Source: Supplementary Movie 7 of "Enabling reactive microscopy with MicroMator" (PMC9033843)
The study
The authors present software that analyses microscope images during an experiment and uses the results to change what the microscope does next, including which single cells receive light.

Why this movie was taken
Budding yeast (S. cerevisiae, strain IB237) grow as a monolayer in a microfluidic plate. Light activates EL222, which drives Cre recombinase; recombination should switch on ATAF1 and then the reporter Far1M-mCerulean, a fusion designed to arrest growth. An opening card shows the designated zone as a white ring. Any cell inside it at any moment is tracked and targeted, with 1 s of light every 6 min until the end, using a micromirror device. Left: time-lapse, bright-field in grey, with cells targeted for recombination overlaid in blue-violet. Right: image of end-of-experiment recombined cells in cyan. 63x objective; total duration, frame interval and scale are not given.

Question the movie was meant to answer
Which cells are targeted over time, and how does the recombined state of cells at the end compare with the targeting?

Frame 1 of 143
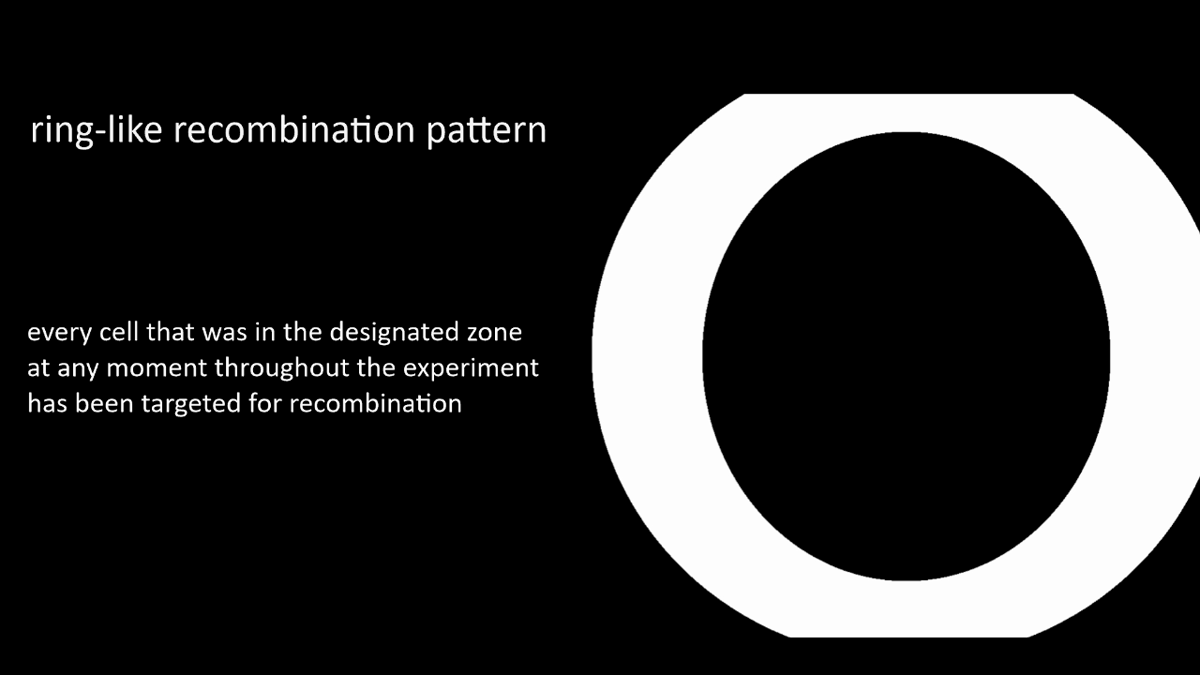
The system is a monolayer of budding yeast carrying a light-controlled genetic switch. From other work, EL222 is a bacterial transcription factor whose flavin-binding LOV domain responds to blue light by freeing its DNA-binding domain, so that it dimerises on its promoter; in the dark it relaxes within about a minute or less. Each 1 s pulse every 6 min should therefore give only a brief burst of Cre expression, and repeated pulses probably let Cre build up until it recombines the locus. That DNA change is permanent and passes to daughters. The recombined cell should then make ATAF1, a plant transcription factor, which turns on Far1M-mCerulean. Native Far1 blocks G1 cyclin–Cdc28 activity, so the fusion should hold cells in G1.

The experiment probes whether a fixed zone can write a lasting state into moving, dividing cells. Budding pushes neighbours around, so a cell that enters the ring and drifts out should stay targeted, and the final pattern could blur beyond the zone.

No cells are shown yet: the card gives only the ring, with an untargeted centre. The field's edges clip its sides and base. Its flat top lies about a tenth of the field below the upper edge, because the mirror device does not reach that strip, so yeast there should stay unlit. The card says nothing about recombination or arrest.

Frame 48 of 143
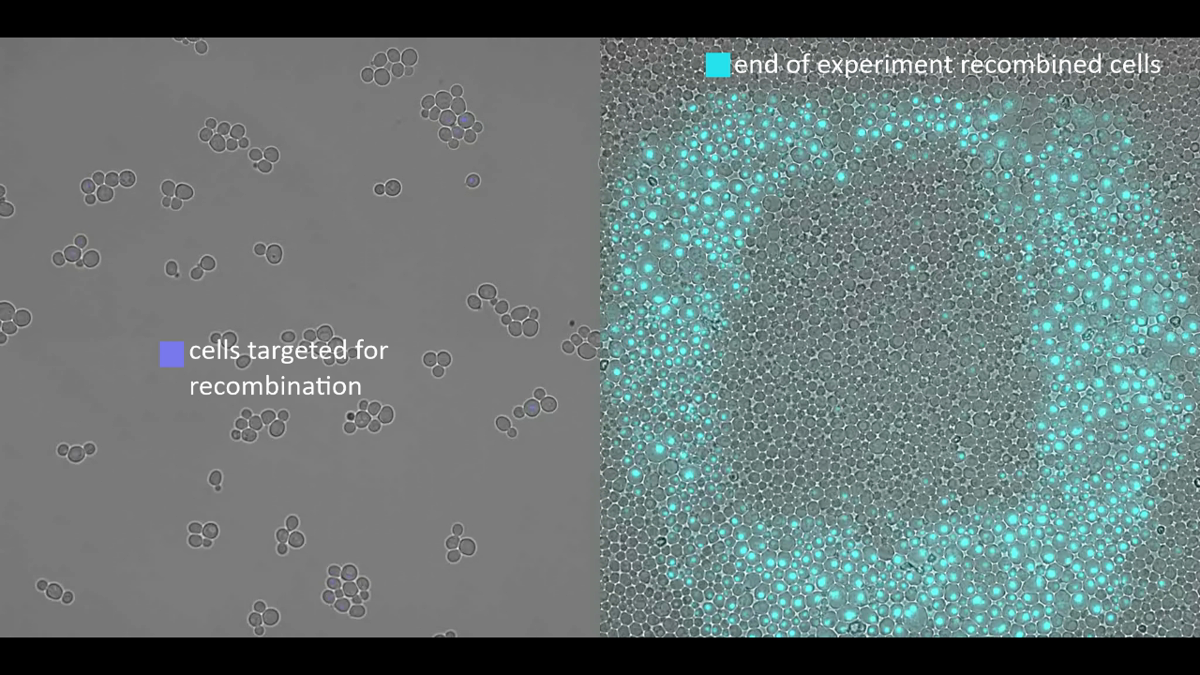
The yeast start as scattered microcolonies, from single cells and budded pairs to clusters of about ten, so the packed endpoint sheet needs many divisions. Roughly 65 countable cells already lie inside the designated ring, yet only about one in six carries a faint mark, while central colonies are unmarked. Every cell in the zone should be receiving pulses, so the mark probably lags light delivery instead of simply recording it.

The endpoint image shows that the circuit wrote a lasting ring: Far1M-mCerulean fills most cells in a broad band, with only rare dim cells deep in the centre, perhaps displaced cells, stray light or leaky recombination. The signal concentrates in one compact spot per cell, probably the nucleus, where native Far1 inhibits Cdc28. Many ring cells are much larger than central ones, as expected if they are arrested in G1 but still growing. Brightness varies widely, so recombination or expression is uneven. The band reaches inside the designated inner edge by up to four or five cell widths, mainly on one flank, probably because colonies straddling that edge grew and pushed targeted cells or their descendants inward.

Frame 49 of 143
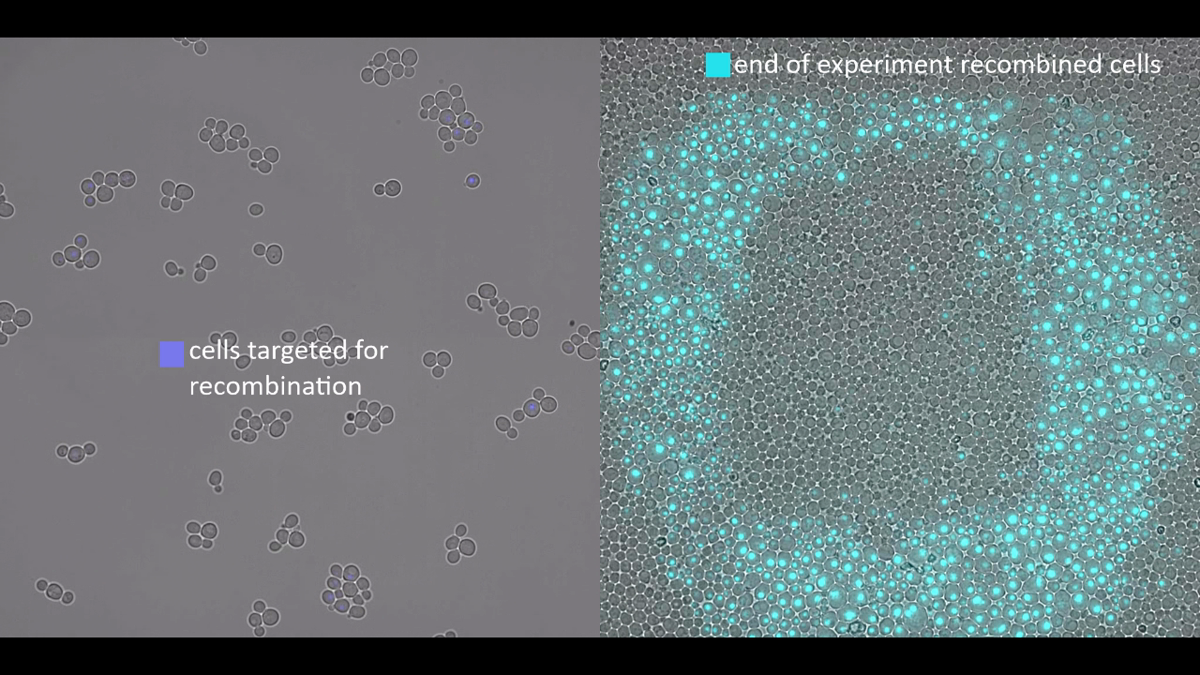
The colonies barely grow over this single step: the clusters keep nearly the same membership, with slight shifts between neighbours and tiny buds only just becoming visible, as expected if the interval is short against a budding cycle (about 90 minutes or more in rich medium, from other work).

One lone round cell now sits in open space between the upper colonies, where none was visible before. It is too far from any neighbour to be a bud, so it probably drifted or was washed in and settled. The sheet may therefore be seeded partly by arriving cells, not only by division of those already present. This one carries no mark.

The mark strengthens in cells that already had it and becomes detectable in a few more ring cells, sometimes beside unmarked colony-mates. It appears as a compact spot inside the cell rather than an even fill. The recombined-cell view is the same endpoint image, so it adds nothing about timing.

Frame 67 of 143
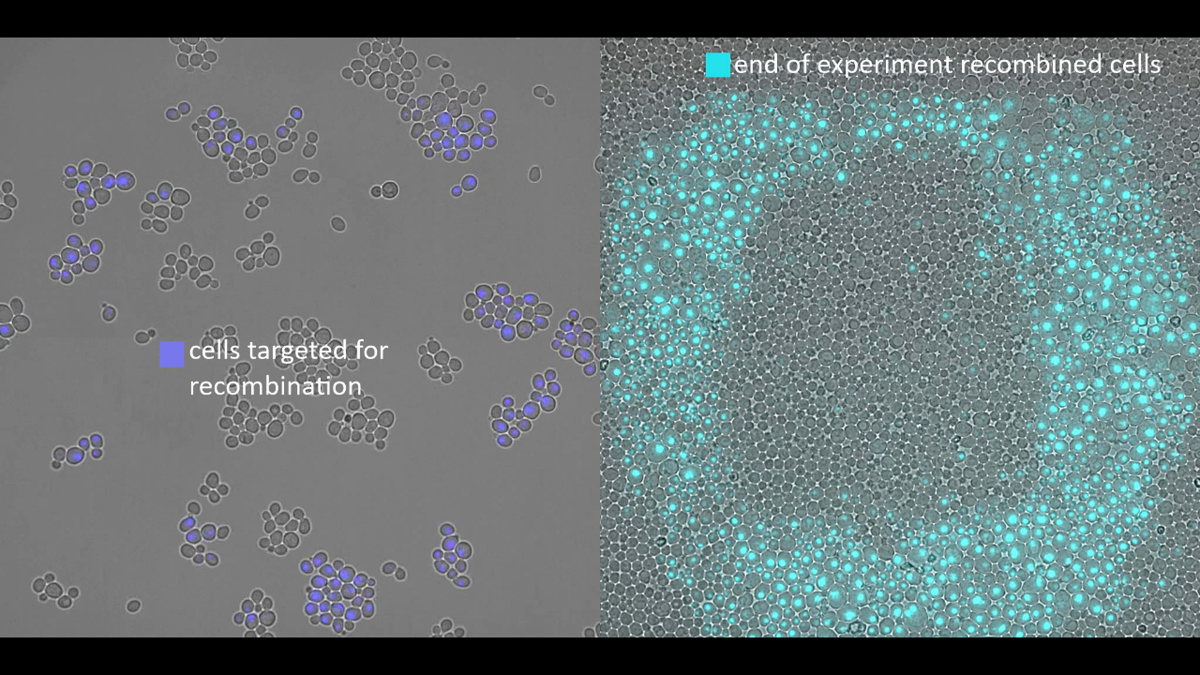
The yeast have gone through about one doubling, and marking has spread through the ring colonies without yet stopping division. Countable cells rise about 2.2-fold in 19 frames; if a doubling takes roughly 90–100 minutes, each frame is probably about 6 min, one per light pulse. A marked chain on the right grows from six cells to about twelve, while an unmarked central triplet reaches about six. A lone marked cell also buds, and both mother and bud now carry the mark. Cre expression, recombination, ATAF1 synthesis and Far1M-mCerulean accumulation probably impose a delay, so any arrest would come later.

The marking appears cell by cell and strengthens gradually, from about a quarter of the cells in the zone to about four fifths, while central colonies stay unmarked. These cells were already inside the ring, so the spread reflects signal building up in resident cells as well as new entrants. A purely on/off targeting label would not be expected to do this; it may reflect accumulated light dose or a fluorescence signal.

More isolated cells appear in open space, supporting seeding by arrivals. One unmarked pair fails to divide, so slow growth alone does not show circuit-driven arrest.

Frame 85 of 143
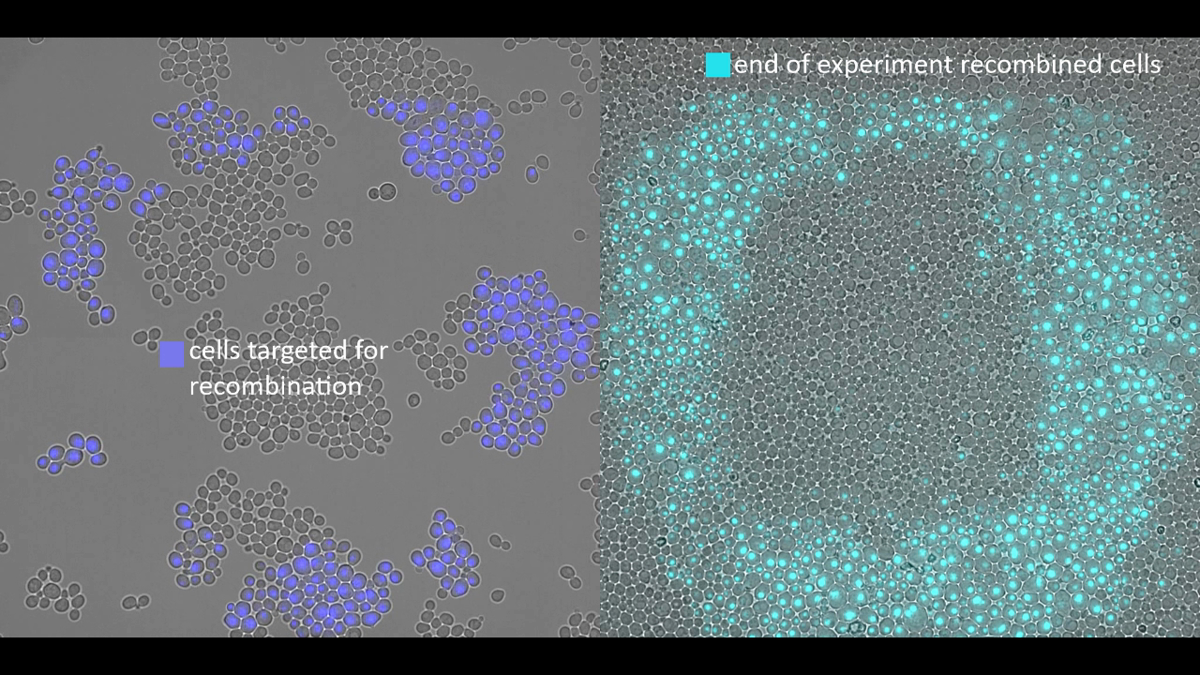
The yeast are still dividing on both sides of the targeting boundary, so the circuit has not produced a general arrest. Cell number nearly doubles again in 18 frames. Central unmarked microcolonies grow and merge into a few larger sheets, while two marked colonies on the right expand at a similar pace and join. The marked mother and bud below the upper-right colony are also absorbed as it spreads. One marked chain at the lower left gains only a cell or so, a possible early slowdown, but an unmarked pair stays just as static. Some marked cells in the upper-right colony look enlarged, consistent with continued growth while division begins to stall.

The marking starts as a small spot in many cells, then brightens and fills more of each cell, until about nine in ten cells in the zone carry it. A late-settling lone cell buds unmarked and acquires signal only gradually. This favours a build-up, perhaps of a fluorescent product, over an on/off mask. A few large cells inside the zone, within the upper-right colony, stay unmarked while their neighbours brighten, which also argues against a mask. Mixed colonies keep unmarked cells in contiguous blocks, so contact alone does not spread the state.

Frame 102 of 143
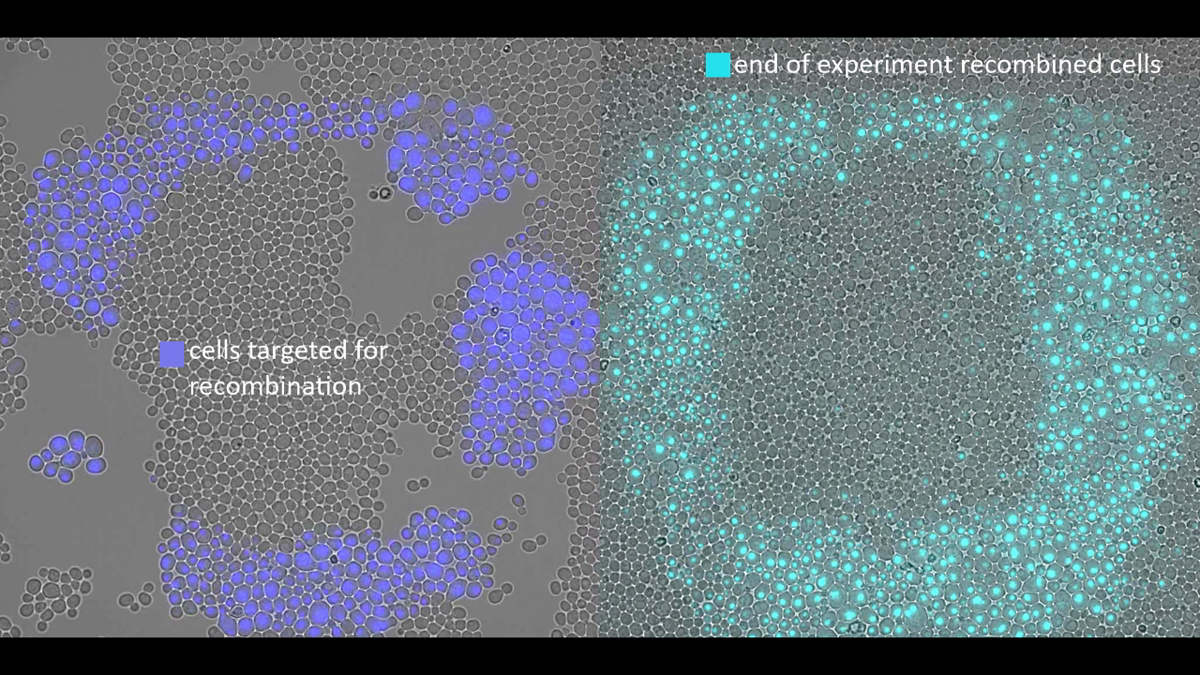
The circuit now seems to be slowing the ring cells, because the two sides of the boundary no longer keep pace. The unmarked central colonies fuse into one tightly packed sheet of small cells. The upper-right marked colony gains comparatively few members while several of its cells become strikingly large; the largest tenth of marked cells widens by about a tenth, while central cells keep their size. The right-hand colony still adds small cells but also holds giants. That mixture fits Far1M-mCerulean building up unevenly: cells held in G1 keep making mass, while others still divide. The isolated marked chain gains only two or three cells.

Some yeast now die. In the right-hand colony one cell collapses into a small refractile remnant and a marked giant turns granular, and an enlarged cell of the isolated chain abruptly loses its mark. The larger cell of the long-static unmarked pair also collapses, so death is not confined to marked cells, and that pair was a poor comparison for the chain.

Marked colonies at the top join through a narrow bridge of smaller, fainter cells, probably recent entrants or daughters. One marked cell that started at the zone's inner edge has been pushed two or three cell widths inward and keeps its mark among unmarked neighbours, as expected if targeting follows the cell rather than the place. Unmarked cells pressed against marked colonies stay unmarked, keeping the boundary sharp despite crowding.

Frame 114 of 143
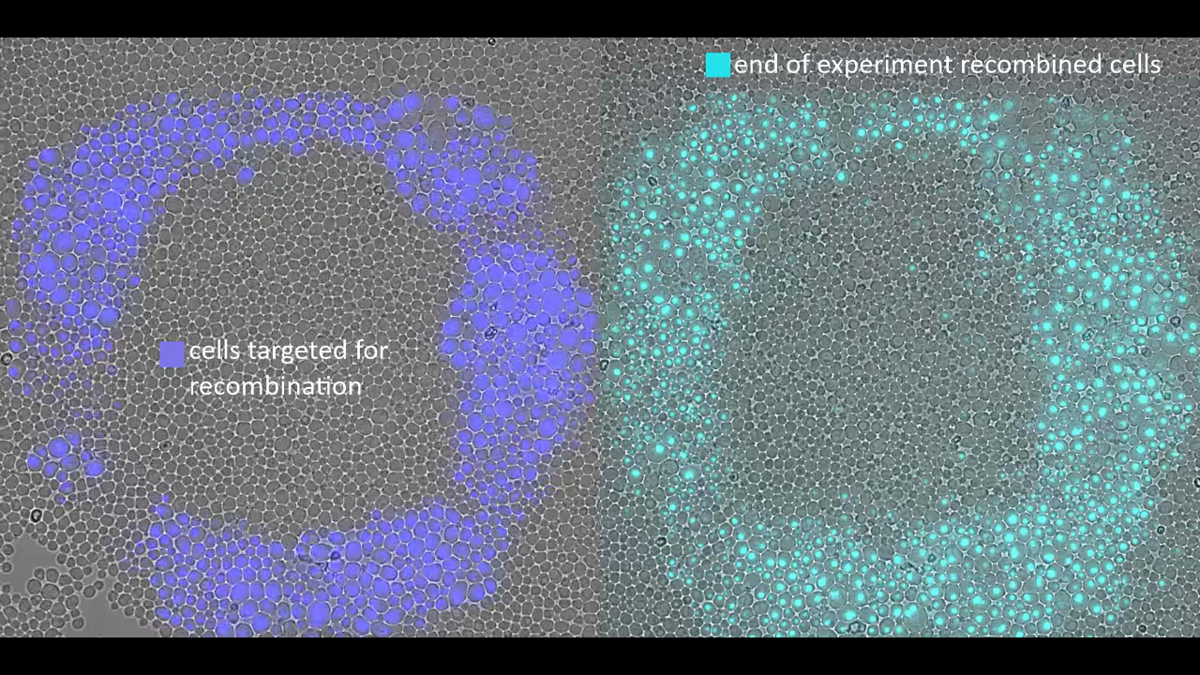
The unmarked yeast have filled most of the open space, so division and displacement now decide who enters the ring. Central colonies close the inner gaps and the sheet becomes almost confluent. The marked chain at lower left adds few cells before unmarked neighbours surround it, strengthening the case for circuit-driven slowing, although crowding now complicates comparisons. Its enlarged cell that lost its mark shrinks to a refractile remnant, and an oversized cell in the upper-right colony turns granular. Overgrowth during a long G1 hold may make cells fragile; in the authors' islet movie an enlarged targeted cell likewise bursts and loses its mark at once. Light toxicity is an alternative, since EL222 with strong light slows growth in another yeast [PMC12322658].

Marking appears in the newly occupied parts of the zone. Small, faint cells link the upper-right colony to the right-hand one, whose lower end joins the bottom band. The left gap fills with unmarked cells first, and only some then gain weak signal. This delay probably reflects a build-up of fluorescent product in newcomers rather than spread between cells.

The displaced solitary cell inside the upper band enlarges among unmarked neighbours. A bright Far1M-mCerulean cell occupies almost the same place at the endpoint, consistent with tracked targeting leading to recombination. The ring thus mixes large early-marked cells with small late entrants, which probably contributes to its uneven final brightness.

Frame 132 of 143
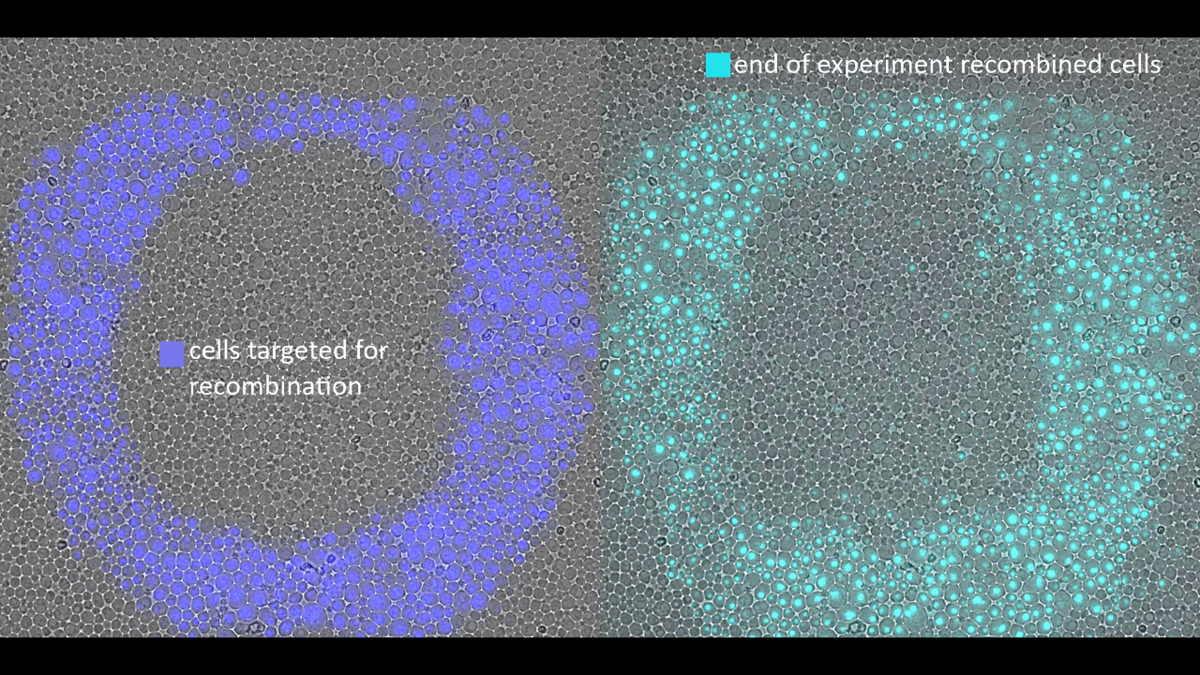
The ring closes because yeast already sitting in its last gaps now switch state, more than because marked colonies expand. The open space at the lower left fills with unmarked cells first. Marking then rises almost in place, from small faint spots to mostly filled cells, joining the left arm to the bottom band. Repeated light pulses probably bring these latecomers past the threshold that early residents crossed long before.

The large cells of the lower-left chain remain recognisable among small, newly marked neighbours, supporting a lasting G1 hold. In the centre, very small cells wedge into the gaps while most neighbours keep their size and place, so only limited division probably continues there under confinement, and the inner boundary barely shifts. Marked coverage of the zone levels off, and the right-hand colony becomes patchier, perhaps from faint daughters or crowding out of focus.

The cells in the endpoint image match the outlines of frame 128, so Far1M-mCerulean was recorded in this interval. By then almost every marked cell has reporter, including the solitary inner cell, and a narrow break in the upper band recurs, so targeting predicts recombination closely. Reporter spots in the late-closing lower-left sector are about a third dimmer than elsewhere, which fits a lag between targeting and reporter accumulation.

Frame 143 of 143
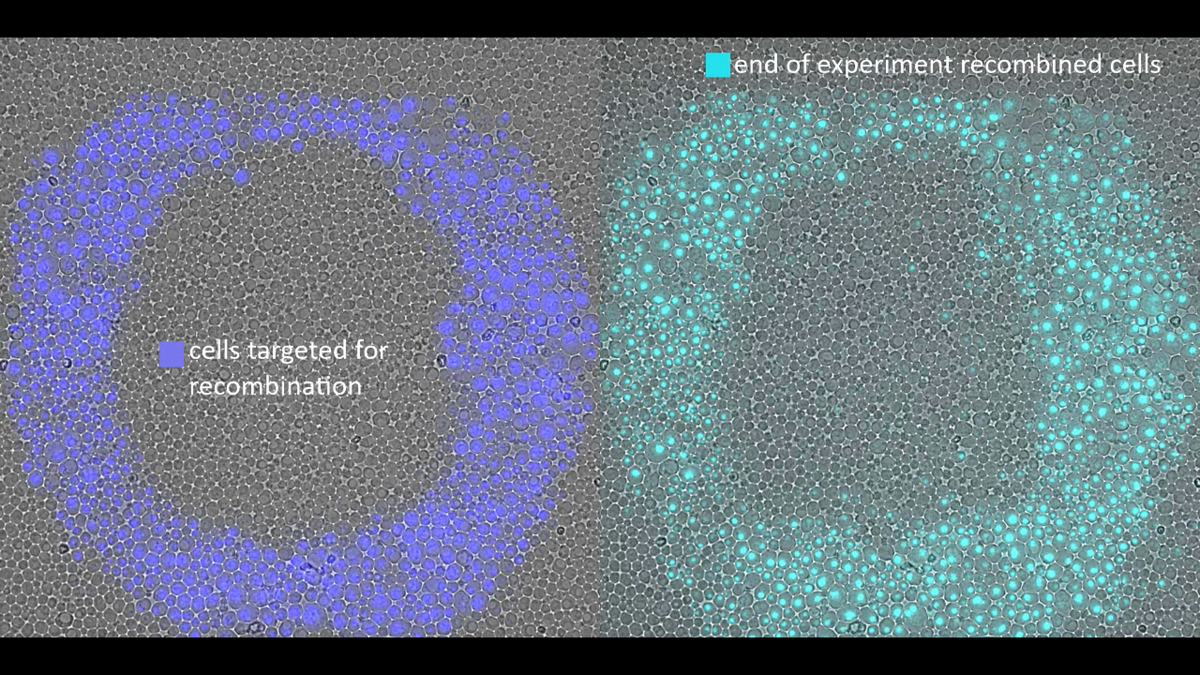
The ring settles into a jammed, nearly static pattern: marked and unmarked yeast largely keep their neighbours, and the boundary does not measurably move. Confluence probably leaves little room for division or displacement, so stasis here no longer separates G1 arrest from crowding. The lasting size contrast, large ring cells beside small central ones, remains the better evidence for arrest. Marking weakens slightly across the ring, perhaps from lower expression in a crowded sheet or cells shifting out of focus. Beside marked cells at the right arm's inner edge, one dark, refractile cell appears late (frame 140) and persists; it may be dying, but one cell cannot implicate the circuit.

The Far1M-mCerulean image, which matches the sheet at frame 128, reproduces the marked band but not perfectly. Nearly all marked cells have reporter, yet about one in eight reporter-positive cells is unmarked. Over half of these sit inside the zone's inner edge, many in a fringe beside the band and a few dim ones deep in the centre, suggesting leak, stray light or lost tracking. The overlay may itself be reporter fluorescence seen only where light is sent: it began as compact spots, vanished from a collapsing cell and is absent from large ring cells that also lack reporter. Its brightest display is saturated, so filled cells do not rule this out, but the movie does not settle it.

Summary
Light pulses turn a fixed zone into a heritable state in a growing yeast sheet. EL222 should drive Cre, Cre recombines the locus, and ATAF1 then switches on Far1M-mCerulean. No clock is shown, so times are frame numbers; early cell number doubles in about 16 to 19 frames, so one frame is probably about 6 min. At frames 48–49 the yeast are scattered microcolonies, and only a sixth to a quarter of the cells inside the zone are faintly marked. Marking reaches about 80% of them by frame 67 and 90% by frame 85, while both marked and unmarked colonies still divide. By frame 102 several marked cells are much enlarged and some marked colonies add few members, while central colonies keep dividing and fuse. This fits delayed, uneven G1 arrest. Between about frames 88 and 111 a few enlarged marked cells turn granular or collapse. Around frame 114 unmarked growth fills most open space, and cells in newly occupied parts of the zone become marked, largely in place. The ring is nearly continuous by about frame 128 and static, with slightly weaker marking, at frame 143, when crowding also limits division. Large ring cells remain beside small central ones.

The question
The movie answers this clearly for the population, partly for individual cells. Marking begins in a few ring cells (frames 48–49), covers most ring colonies (85), gains late entrants (114) and closes the ring (about 128). It follows cells: one marked at the inner edge is pushed inward by frame 98 and stays marked, and the right-hand colony carries marking inside the zone's inner edge. The endpoint Far1M-mCerulean image matches the sheet at frame 128, so later frames cannot affect the comparison. It reproduces the ring, its largely negative centre and the solitary cell. About 99% of marked cells have reporter, but about 12% of reporter-positive cells are unmarked. Brightness varies, and the late-closing lower-left sector is weaker. One endpoint image cannot show when each cell recombined, and no unlit chamber measures leak. Marking rises gradually in cells already inside the zone, so it lags light delivery and may be fluorescence rather than a targeting mask.

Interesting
1. Ring cells differ greatly in size, with giants beside small marked cells (frames 102–143). Early recombination may allow longer G1 growth; small cells may be late entrants or may escape arrest. A few large ring cells carry neither mark nor reporter, so size alone does not prove the circuit acted. I am fairly confident of the contrast, less of its cause. Timed Far1M-mCerulean imaging with a budding or Whi5 marker, plus an arrest-dead reporter, would test it.

2. Some enlarged marked cells die (frames 88–111), and an enlarged targeted cell bursts in the authors' islet movie. In other work, yeast overgrown during G1 arrest are impaired [PMC6386581], while EL222 with strong light can itself slow growth [PMC12322658]. An unmarked cell also died, so confidence is moderate. Scoring death in lit cells with an arrest-dead Far1 would separate overgrowth from light toxicity.

3. Reporter-positive but unmarked cells lie mostly inside the zone's inner edge, many within a few cell widths of the band and a few dim ones deep in the centre. They could reflect scattered light, dark recombination or targeted cells whose tracking was lost; the crowding near the edge favours scatter or lost tracking, but does not exclude leak. Full lineage tracking, an unlit chamber, and positive-cell counts against distance from the illuminated edge would discriminate.

